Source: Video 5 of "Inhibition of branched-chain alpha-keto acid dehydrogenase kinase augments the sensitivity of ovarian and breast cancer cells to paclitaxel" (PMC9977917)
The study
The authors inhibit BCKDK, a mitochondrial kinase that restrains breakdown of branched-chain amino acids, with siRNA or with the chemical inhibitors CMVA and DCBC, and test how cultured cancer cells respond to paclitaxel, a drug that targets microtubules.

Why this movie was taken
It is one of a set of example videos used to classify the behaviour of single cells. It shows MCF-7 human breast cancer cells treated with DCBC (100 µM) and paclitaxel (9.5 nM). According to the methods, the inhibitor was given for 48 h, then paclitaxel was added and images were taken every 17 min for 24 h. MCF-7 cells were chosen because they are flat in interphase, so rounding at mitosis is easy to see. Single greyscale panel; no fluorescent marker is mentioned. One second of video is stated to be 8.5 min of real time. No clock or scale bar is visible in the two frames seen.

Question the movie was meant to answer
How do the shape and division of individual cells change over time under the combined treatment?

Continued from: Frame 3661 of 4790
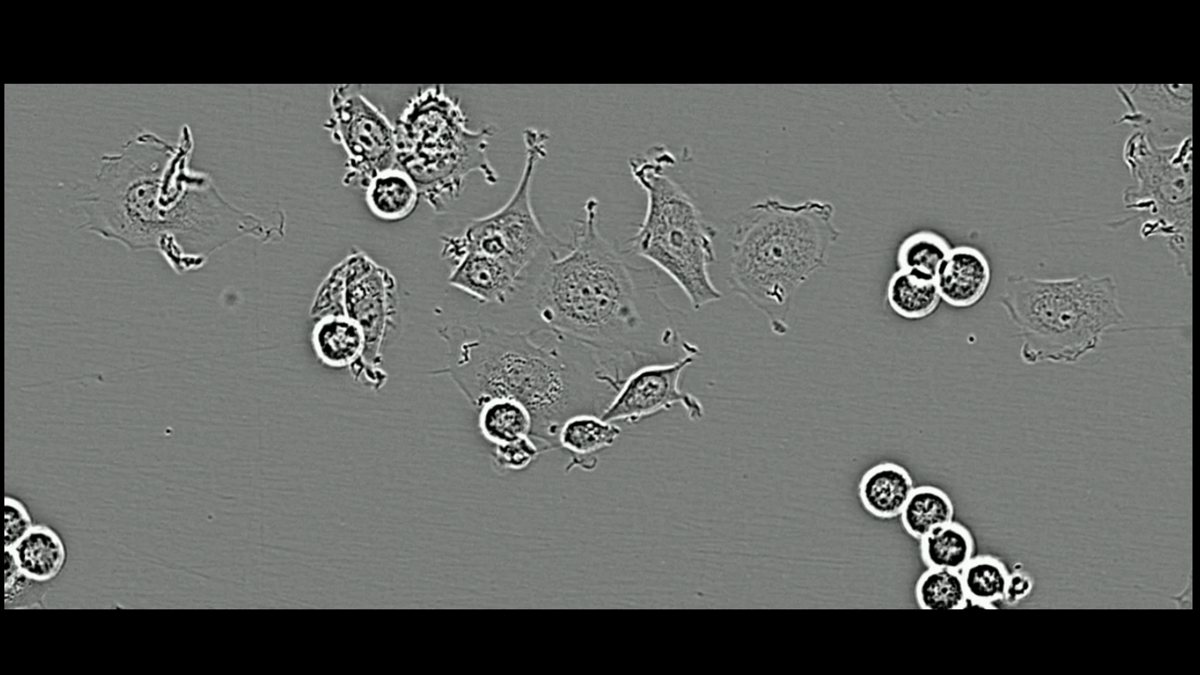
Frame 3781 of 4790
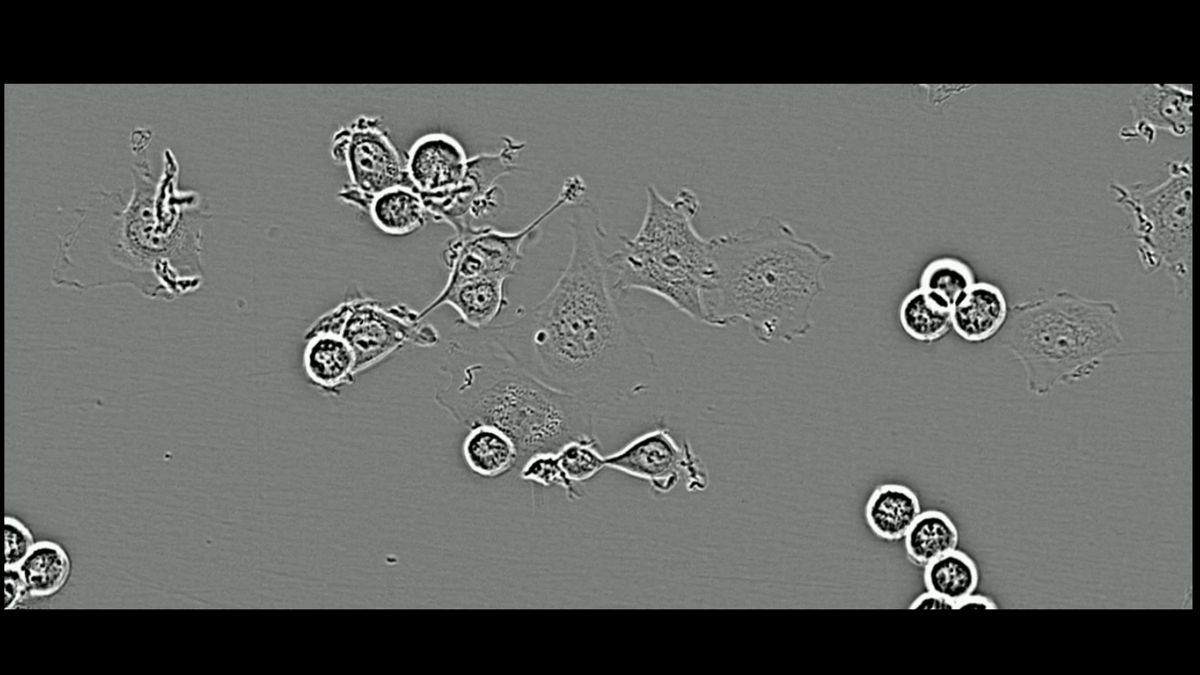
The ruffled cell in the upper cluster has rounded into a large ball within roughly one imaging step (times are my estimates), so its contraction and dense ruffling now look like retraction before probable mitotic entry rather than death. A flat remainder with a ruffled protrusion lies beside it, perhaps a neighbour it had covered. Having been round for only about half an hour, it could still re-spread like the earlier contractile cells.

The partner whose fate was open now flattens into a small ruffled wedge and rejoins its oval sibling, which retains nucleus-like detail. Adhesion and lamellar activity in both products strengthen late, unequal mitotic exit over apoptosis, although their chromosome content and long-term survival remain unknown.

The other visible balls stay mottled and unfurrowed, consistent with continued checkpoint arrest; their common downward displacement is mostly field drift. Interphase cells still form contacts: the central pair extends a thin process to the left-hand cluster, and two flat cells to its right now abut.

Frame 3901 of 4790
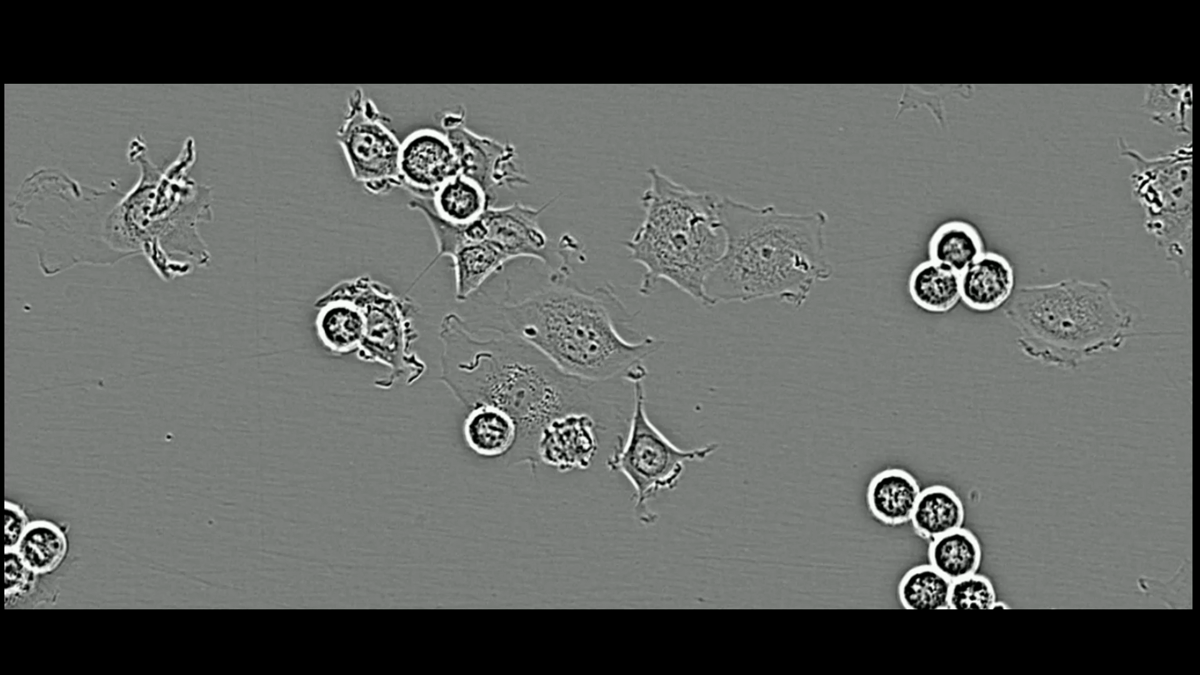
The first cell to arrest now reverses its division: its two products come back together as one body. Within roughly one imaging step, about 3.7 h after it began to divide (times are my estimates), the two attached products lose their separate outlines and nucleus-like detail and become a single granular, knobbly mass, which is slightly more compact an imaging step later. The authors' arrow marks it, and the supplement describes this video as cytokinesis that starts and reverts to a single cell. The mass covers about the same area as the two products together, so nothing has visibly been shed. Regression of an uncut bridge would merge the cytoplasms and leave one cell with more than one nucleus or extra micronuclei; no membrane or DNA marker proves that here, and piling up would look similar. The coarse, bubbly edge keeps apoptosis possible. However, in the authors' companion example of reversed cytokinesis in MDA-MB-468 cells, the arrowed reunited cell is also small and knobbly, then smooths and later flattens.

The spindle-shaped neighbour breaks its thin contact with the mass and extends several arms, while the broad cell above retracts its long tail. The large upper ball has stayed round for nearly an hour, supporting mitosis. The other balls remain unfurrowed.

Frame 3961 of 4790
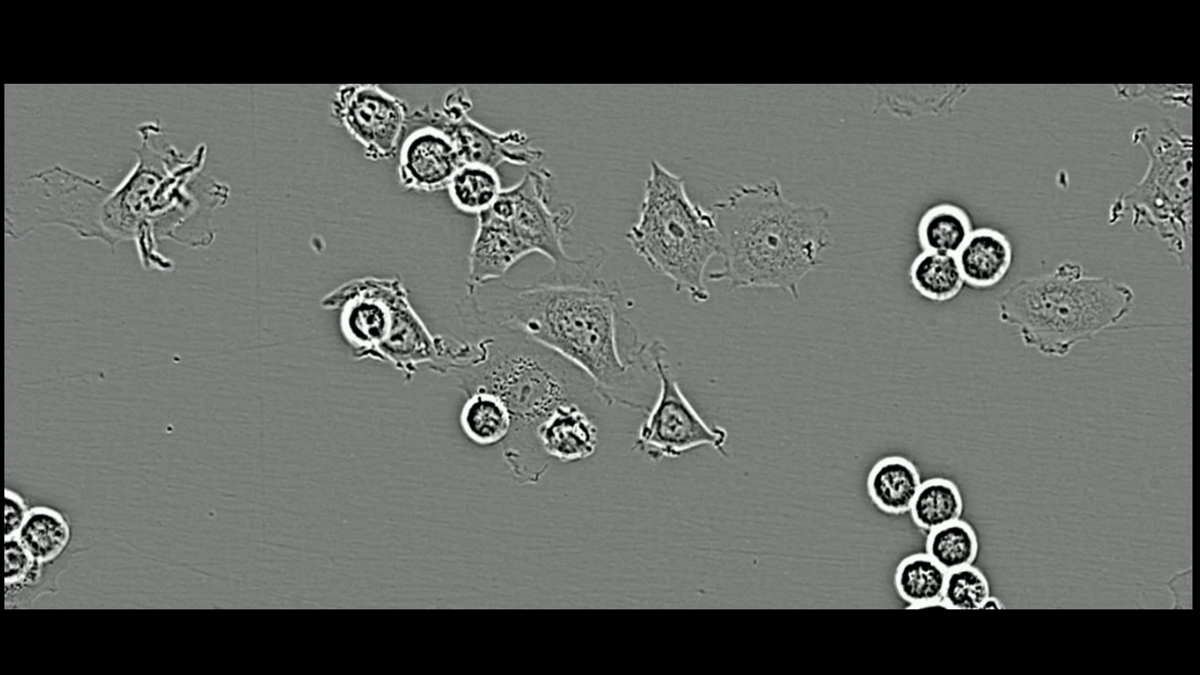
The reunited cell stays a single compact body over about one imaging step (17 min by my estimate): it remains irregular and knobbly, gains a denser, brighter edge, and shows no nucleus or daughter outlines returning. A contractile cortex that has lost most of its adhesion would explain this after a regressed division. Caspase-driven contraction would look similar, but nothing has fragmented, so death is not shown.

The other balls keep smooth rims and mottled contents without furrows, consistent with a checkpoint that is still unsatisfied. The large upper one has now been round for over an hour.

Interphase cells reshape quickly. The spindle-shaped cell pulls in its arms to become a triangle, the granular cell withdraws its upper-left margin while ruffling below, and the flat cell beside the trio draws in one edge while a new ruffle forms on top. Such local retraction and protrusion imply working actomyosin and Rac-type actin dynamics, so the motile machinery survives while division stalls.

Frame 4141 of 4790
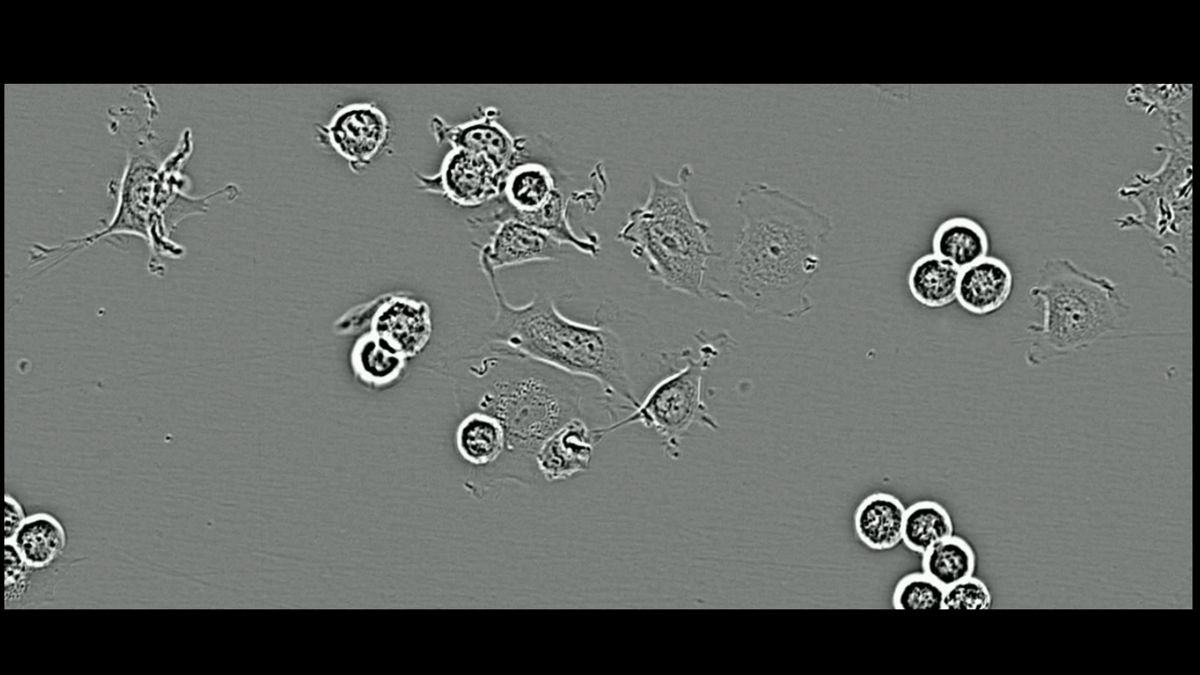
Two more flat cells round up, but they differ in how far they have gone toward mitosis. The separate cell at the top of the upper cluster draws in over about 50 min (times are my estimates) and becomes a ball with retraction fibres, yet dark nucleoli are still visible inside, so it has rounded without clear nuclear breakdown. The flat cell beneath the left-hand ball rounds faster, within one imaging step, leaving a thin strip behind and setting the older ball beside it. The pair is therefore two neighbours, not daughters. Either could still re-spread.

The large upper ball, round for about 2 h, loses much of its refractile rim, perhaps flattening in an early slippage without division. The reunited cell rounds a little, then abruptly dims and flattens around a curved fold. A brief attempt to re-spread would explain this; loss of membrane integrity in a dying cell is an alternative, so its death is unconfirmed.

Other balls stay unfurrowed. The far-left cell withdraws its lamella to thin arms, showing contractility persists.

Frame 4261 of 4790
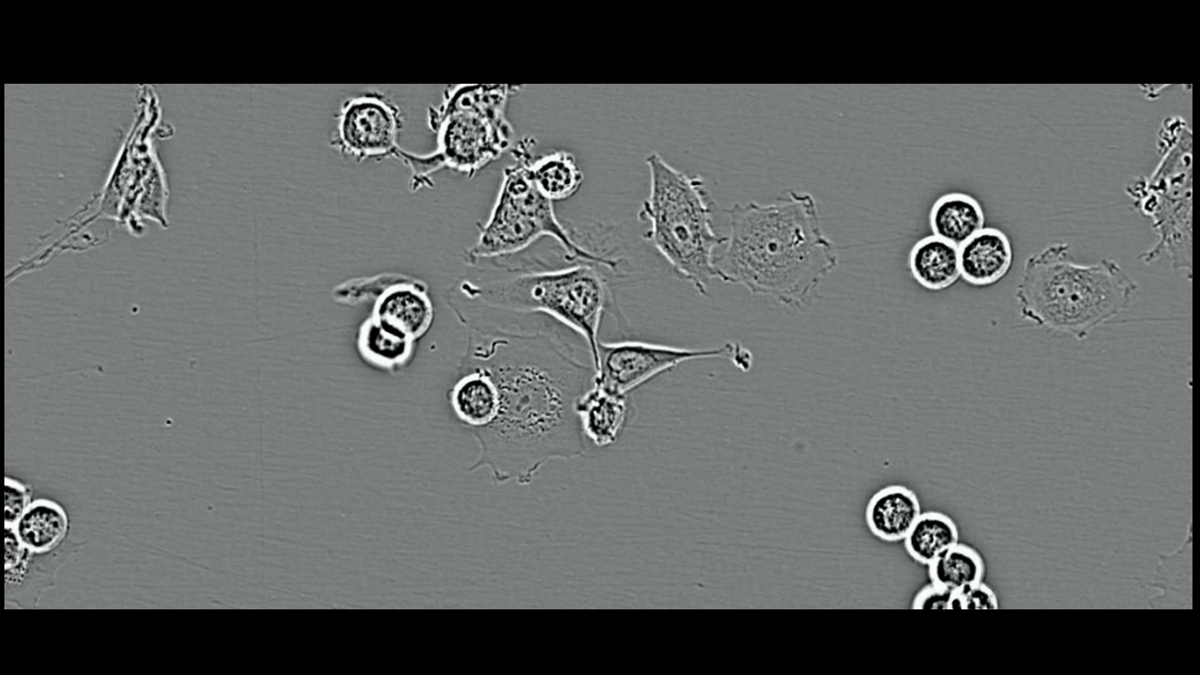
A small ball in the upper cluster may be leaving mitotic arrest after roughly 6 h (times are my estimates), counted from when its nucleoli disappeared. It keeps a smooth refractile rim for the first imaging step, then within the next its edge becomes knobbly and its contents break up into scattered dark spots. Cortical blebbing could mark the start of slippage or of apoptosis; re-spreading would indicate slippage, and fragmentation death.

The reunited cell did not stay flat: it contracts into a granular body with a small bud, then a compact, knobbly one without the bud. Renewed contraction argues against the simple loss of membrane integrity I raised and fits a living cell with unstable adhesion, though a blebbing death remains possible. The large upper ball stays round, so slippage there remains unconfirmed; its neighbour at the top has a duller, fringed rim and still shows nucleoli, so it has not clearly entered mitosis.

Flat cells still contract and polarise: the central cell narrows to a triangle, the spindle-shaped cell extends one long ruffled process, and the far-left cell elongates. Other balls remain unfurrowed.

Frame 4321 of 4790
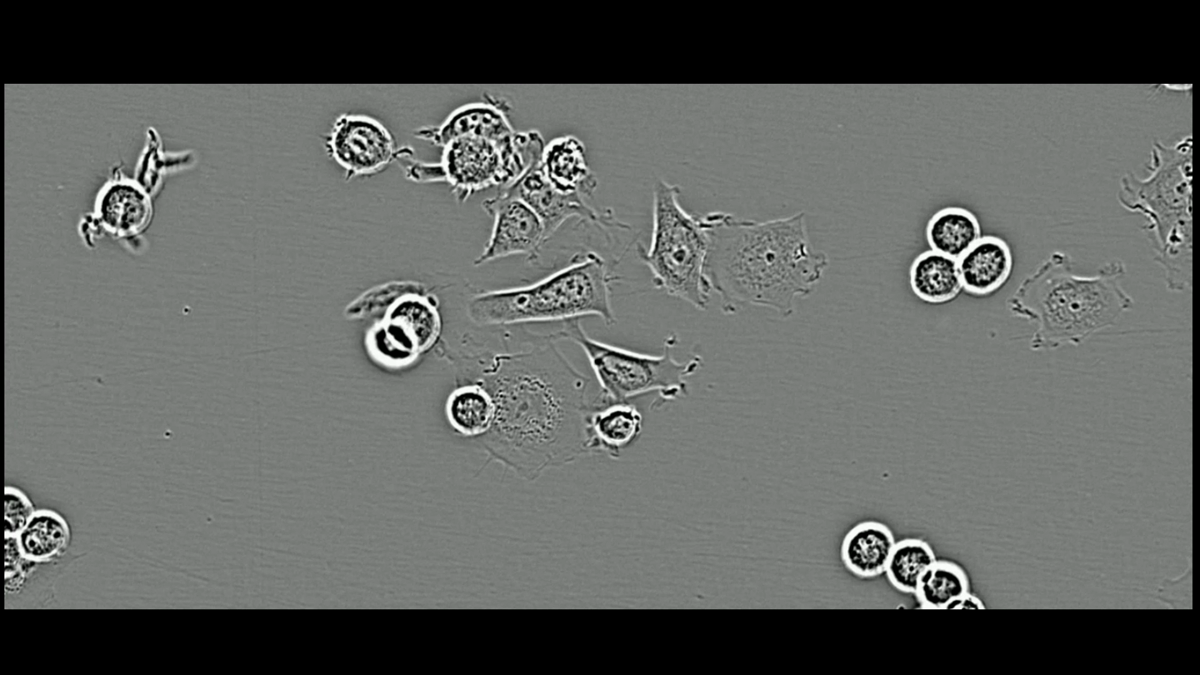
The small ball in the upper cluster has lost its mitotic shape. Over about one imaging step (17 min by my estimate), it becomes a lobed, elongated body with coarse, clumped contents. Strong cortical blebbing after roughly 6 h of arrest fits early apoptosis or a disordered exit. It has neither fragmented nor re-spread, so its fate is open.

The far-left cell rounds in the same step. This matters because it had been one of the broadest, thinnest cells, so great spreading does not exclude late rounding. The narrow branched bodies at its edge are not retraction remnants: they have lain on it for many hours and are probably debris. It may be entering mitosis, but earlier contractile cells also rounded briefly.

The separate ball at the top keeps a bright rim, but the dark bodies at its centre resemble the nucleoli it has shown since it drew in, so its nucleus is probably still intact. The reunited cell becomes a smaller, smoother ball, as a single living cell might after a regressed division.

Below the cluster, the adjoining flat pair separates out of its triangular outline, and neither cell rounds or furrows. The spindle-shaped cell retracts its long process into short arms. Other balls remain unfurrowed.

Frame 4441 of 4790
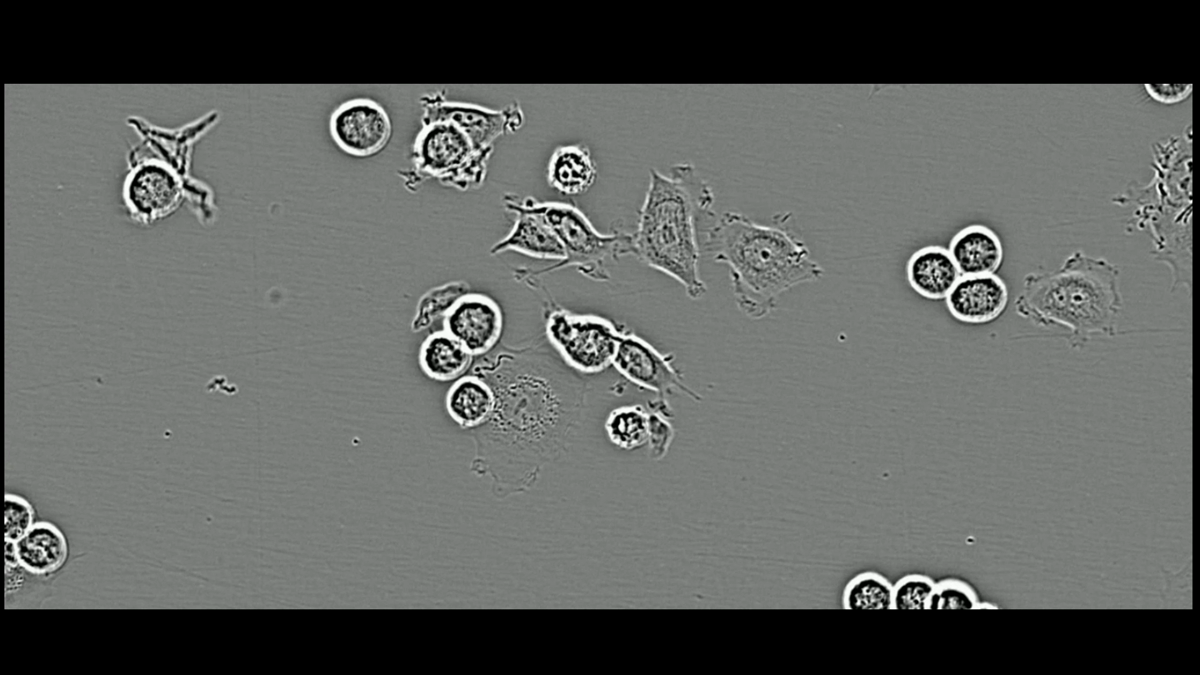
The small ball in the upper cluster is still failing to divide. Over two imaging steps (about 34 min, my estimate), it draws its lobes back into a ball and loses contact with the flat pair below, keeping a knobbly rim and coarse dark clumps. Detachment without re-spreading leans toward early apoptosis over slippage, but it has not fragmented.

The separate ball at the top now does look mitotic: within one step it loses its retraction fibres and its nucleoli and becomes smooth and evenly mottled, about an hour or more after it first drew in. The stacked left-hand balls slide apart as two whole cells, confirming neighbours, not daughters. The elongated flat cell to their right first tapers, then within one step contracts into a thick, refractile body against the spindle-shaped cell; it may be entering mitosis or merely contracting.

The reunited ball turns knobbly, and a flat, ruffled piece now lies against it. This could be a sibling re-emerging, which would argue against fusion, or a lamella or bleb of the single cell. The far-left cell stays round, with the narrow branched bodies still attached. The other balls remain unfurrowed.

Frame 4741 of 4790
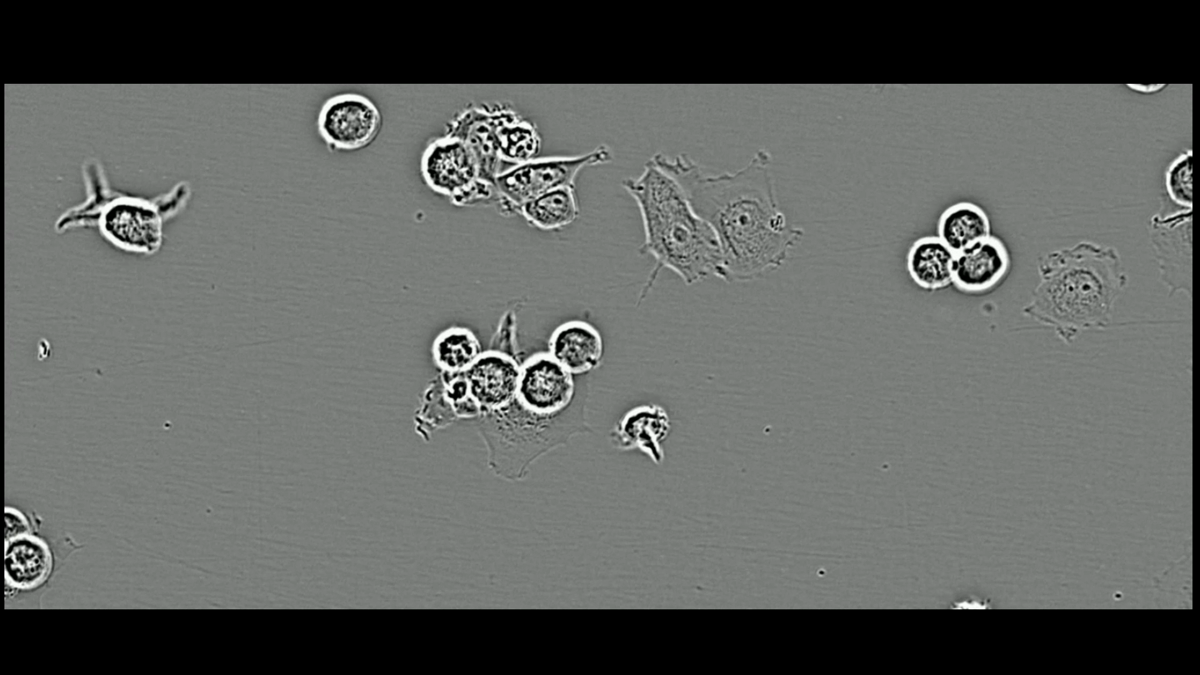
Mitotic entry continues while one older arrest breaks down. The cell that contracted against the spindle-shaped one smooths into a large ball within about half an hour (times are my estimates), and the spindle-shaped cell rounds about half an hour later. Both stay round, supporting mitotic entry over mere contraction, and drift onto the granular cell beside the other balls.

The ball on that granular cell's margin, probably arrested for roughly 11 h, keeps its bright rim until the last half hour. It then dulls and roughens, leaving small, dense lobes and a ruffled, flattened piece. Partial spreading favours slippage or unequal exit, perhaps as cyclin B declines; early apoptosis is also possible.

The small upper-cluster ball rejoins the flat pair, still coarsely clumped and unfragmented. The failed-division body blebs, rounds and finally grows a spike, while its adjoining flat piece disappears from view, so sibling re-emergence remains unproven. Such prolonged cortical activity argues against completed death. The trio stays undivided, and flat cells keep reshaping.

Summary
MCF-7 cells round up to divide, and they normally flatten again as two daughters once every kinetochore is attached. Paclitaxel stabilises microtubules, so unattached or untensioned kinetochores probably keep the spindle checkpoint active here; spindles and cyclin B are not visible. Times are estimates from playback rate. Nearly all cells began flat. The first became a ball at about 2.5 h and stayed round for about 12 h. Others rounded at about 9 to 11 h, then most of the right-hand group between 11.6 and 13.3 h, with further entries to about 22 h. No tracked ball divided into two lasting daughters. The first began a many-lobed cytokinesis at about 14.5 h, resolved into two unequal products that partly re-spread, and at about 18 h reverted to one body, which kept contracting and changing shape. Two more balls lost their smooth shape after roughly 6 h (at 20 h) and 11 h (at 22 h). Several broad flat cells stayed in interphase and motile, so the visible effect fell mainly on cells entering mitosis.

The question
The movie answers this largely, and for the arrowed cell specifically: flat, then round for about 12 h, then an attempted division, then reversal to a single body (frames 601, 3181 to 3661, 3901). The supplement lists the video as an example of this reversed cytokinesis. The merged area matched that of the two products and nothing fragmented, so death is not shown; without membrane and DNA markers, true fusion is inferred. Several other balls were still arrested when last seen, and others left view. Some cells round briefly, or round while nucleoli persist, so rounding needs duration or nuclear change to count as mitosis.

DCBC's contribution cannot be judged from single fields. In the authors' paclitaxel-only MCF-7 movie, several marked cells stay round for most of a day, so long rounding does not require DCBC. In their mitosis example, which had both drugs, cells divided in two within about 35 to 70 min of rounding, so the combination does not block every division.

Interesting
First, four broad flat cells, including the granular one, never rounded in about 22 h, yet another very broad cell rounded at about 20 h. Broad cells may therefore be slow-cycling rather than permanently senescent or polyploid. I am confident of the behaviour, not the cause. FUCCI imaging, EdU, p21 and senescence staining, and DNA content would test it.

Second, the first cell's products parted with a thin strand between them, then reunited after nearly 4 h. A bridge that was never cut could let the furrow regress; multipolar anaphase often causes partial cytokinesis failure in other work (PMC10602348). I hold reversal with fair confidence and the multipolar cause with low confidence. H2B, tubulin and membrane markers would test both, and a caspase-7 reporter would test for death, since MCF-7 cells lack functional caspase-3 (PMC3685568).

Third, seven right-hand neighbours entered mitosis within less than 2 h of each other. Shared ancestry could synchronise them, or a local signal could, or it could be chance. Lineage tracking from before treatment, comparing sisters with unrelated neighbours, would test this.

